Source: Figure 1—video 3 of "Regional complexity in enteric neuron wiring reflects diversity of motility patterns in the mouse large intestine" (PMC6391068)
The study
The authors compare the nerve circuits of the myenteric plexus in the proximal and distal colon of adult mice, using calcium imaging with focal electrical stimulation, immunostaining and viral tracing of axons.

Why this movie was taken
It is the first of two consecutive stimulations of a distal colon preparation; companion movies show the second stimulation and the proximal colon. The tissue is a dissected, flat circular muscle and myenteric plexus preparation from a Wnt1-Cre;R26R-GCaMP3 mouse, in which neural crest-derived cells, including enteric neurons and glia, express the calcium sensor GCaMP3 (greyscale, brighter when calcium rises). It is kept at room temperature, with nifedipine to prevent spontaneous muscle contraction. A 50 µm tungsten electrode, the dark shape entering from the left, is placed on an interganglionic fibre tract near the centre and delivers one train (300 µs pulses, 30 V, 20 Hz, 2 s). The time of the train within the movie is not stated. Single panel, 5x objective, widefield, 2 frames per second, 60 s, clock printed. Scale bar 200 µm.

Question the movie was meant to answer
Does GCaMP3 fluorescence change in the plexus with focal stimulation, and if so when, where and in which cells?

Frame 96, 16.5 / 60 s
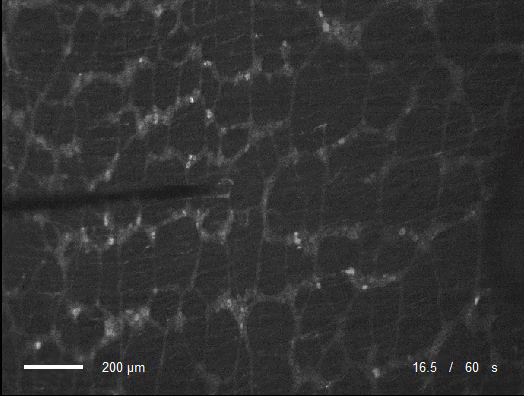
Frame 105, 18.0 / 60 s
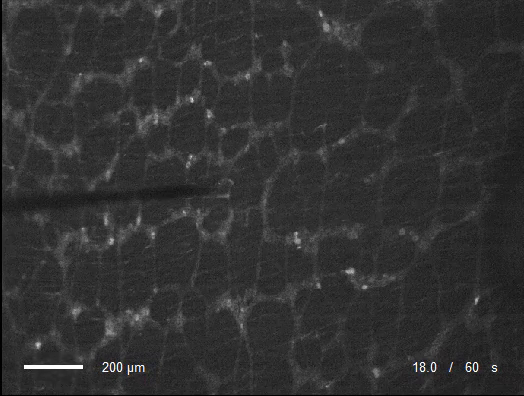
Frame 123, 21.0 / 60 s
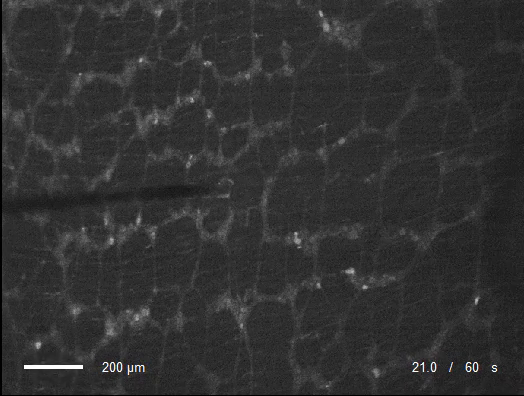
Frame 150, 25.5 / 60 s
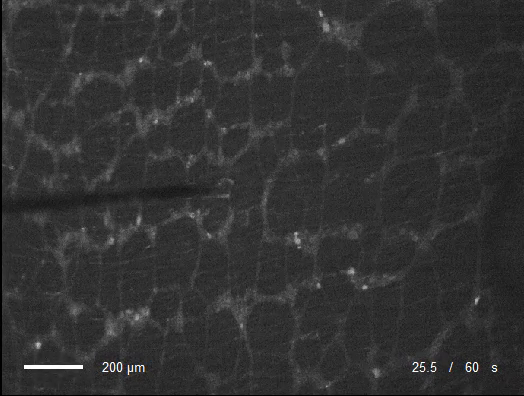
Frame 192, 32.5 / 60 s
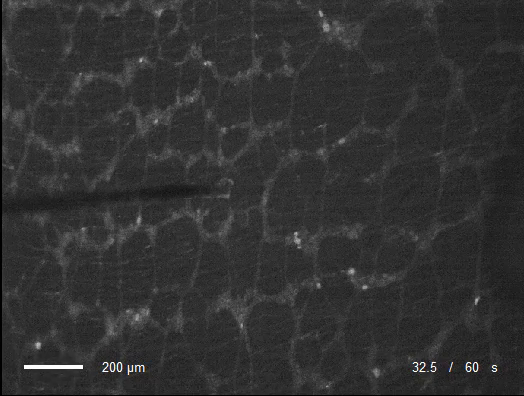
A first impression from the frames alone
A cell in the loop by the tip gives a late response about twice its train response, followed by a nearby spot. Seen in frames: a cell at the bottom of the loop had faded after the train. It switches on at about 21.5 s, is clear at 22.5 and 24.0 s, and reaches roughly twice its train response. A spot in the adjoining strand follows at about 22 s, peaks at about 25 s, and both are back by about 30 to 32.5 s. The late response exceeds the direct one, so slow clearance cannot explain it. The order within one ganglion suggests that one cell may drive the other or that both share a slow input. According to my notes, the loop site fires at about the same time after the second train. Inference: a neuron escaping from a post-spike hyperpolarisation into slow excitation, or a glial store release with a fixed delay, would look like this.

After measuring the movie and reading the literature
One gut cell fires eleven seconds late, twice
After a two-second shock to a gut nerve strand, one small cell near the electrode lights up only about 11 seconds later, and it did so in both of two trials, whereas a second spot that seemed to follow it lit up in only one of the two and most other late cells did not keep their timing.

What cannot be tested comes first: there is no unstimulated movie, drug block, staining or third trial, so cause and cell type are inference. And the distal late sites as a group do not keep their timing (1 of 4 within 0.5 s, p=0.25). The claim kept here is about one cell in two of two trials.

The late event is real. In the small ganglionic loop beside the electrode tip, a source about 13-14 um across is at baseline until 21.0 s, jumps at 21.5 s, peaks at 23.5 s with dF/F 0.68, and is gone by about 32 s. None of 1500 random plexus patches rose as much; the tissue did not move and no field-wide change occurred then.

Two parts of the first reading do not hold. The late response is twice the train response only in raw numbers (49 against 23). During the train the surrounding ganglion rose by 46, and the train-time map shows a dim gap at the cell. The early signal is best read as neuropil and scattered light. This weakens the idea of a neuron escaping its own post-spike hyperpolarisation. Second, the spot in the adjoining strand does follow in this movie, by 0.5-2 s, but in the second trial the loop cell fires at 84% of its first peak and the spot stays silent.

What repeats is the loop cell's timing: 21.0-21.5 s again, waveforms correlating 0.977 at zero lag, though the second upstroke is slower. Chance would give such a match a few percent of the time, perhaps 10% after selection (my estimate). Detected rises in the distal field gather at 15.5-30 s (24 in 29 s, against 1 in 14 s before the train), but over the whole later period the contrast is weak (about p=0.08, hand calculation). In the proximal pair 22 of 41 sites repeat within 0.5 s (p=0.0002), but that tissue moved.

The best account is a train-triggered, slow, indirect response (about 80%); neuron or glia cannot be told. Delayed secondary glial responses to this stimulus are published by the same lab, and delayed glial latencies of about 20 s are known in the submucosal plexus under VPAC2 block. The source paper reports no latency or late response in the parts read or figures viewed. It is a new case of a known kind; the unreported part is one cell's repeatable 11 s delay. Repeated trains, no-train controls and Hu and Sox10 staining would settle it.

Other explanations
1. Glial delayed response, about 42%. For: Wnt1-GCaMP3 labels glia; the same lab reports delayed glial calcium after a 2 s, 20 Hz train; no separable direct response; a plateau of several seconds; more gradual upstroke in ES2. Against: steep upstroke in ES1 (67% of peak in one image) and asymmetric decay, where glia are described as near-Gaussian. Footprint does not decide.
2. Late-firing neuron (slow excitation or polysynaptic route), about 38%. For: upstroke then decay; half-decay 3.5-4.5 s, close to 4.5-5 s in one train-locked cell (one comparison cell only); the paper says such trains normally elicit slow EPSPs. Against: no separable soma response during the train; slower upstroke in ES2. Escape from a post-spike hyperpolarisation is specifically weakened because no initial firing is shown.
3. Chance match of spontaneous events, about 20%. For: only two trials; spontaneous cells exist, e.g. (122,84) at 4.5 s in ES1 and 28.5 s in ES2; (135,224) shifts from 33.5 to 22 s. Against: matching latency and waveform at the loop cell.
(Rivals 1-3 sum to 100%.)
4. Loop cell drives the second spot: came out against, 1 of 2 trials. In ES2 the loop cell fired at 84% of its ES1 peak and the spot did nothing. Conditional coupling about 5%.
5. Movement, focus, display or frame artefact: excluded for the distal pair. Drift at most 0.1 px, local source, no field-wide step at 21.5 s, grey level well below saturation.

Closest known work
Nearest: PMC3801083 (Boesmans 2013, passages opened). Same lab, colonic myenteric ganglia, fibre-tract train 2 s, 20 Hz, cells with a delayed secondary calcium transient read as glia; it warns that a crossing fibre adds a false early response, as at our site. Left as new: an ~11 s latency repeated in one cell over two trains, not found in the passages read; cell identity is not established here.
PMC5403822 (Fung 2017, passages opened): same train, mouse submucosal plexus; delayed glial latency 20.5 s only with a VPAC2 antagonist, not in time controls; VIP-evoked neuronal latencies 1.5-18 s. Differs: plexus, drug, latency.
PMC4639702 (passages opened): Wnt1- and GFAP-GCaMP3 in mouse colon; glia lag neurons by seconds in motor complexes. Differs: shorter lag, spontaneous or distension-evoked.
PMC6504831 (passages opened): mouse distal colon, 20-pulse trains and glutamate agonists; delayed glial transients noted, not studied. Differs: agonist-evoked, delay of a few seconds.
PMC9232139 (passages opened): slow EPSPs excite at their start and then suppress firing, which does not predict an 11 s silent latency.
PMC5816811: seen in search only, not opened.

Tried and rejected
Movement, repeated frames and field-wide brightness as causes in the distal pair: rejected. Slow clearance: rejected. 'Late response twice the train response of the same cell': true as raw numbers, rejected as cell physiology after ring correction. Loop cell driving the second spot: failed in ES2. General fixed latency among distal cells: not found (p=0.25, n=4; rho 0.06, n=6). Proximal movies as clean confirmation: not accepted because of movement and because some 'late-only' cells there also show a train-time rise. A non-rigid motion correction of the proximal pair was not done.

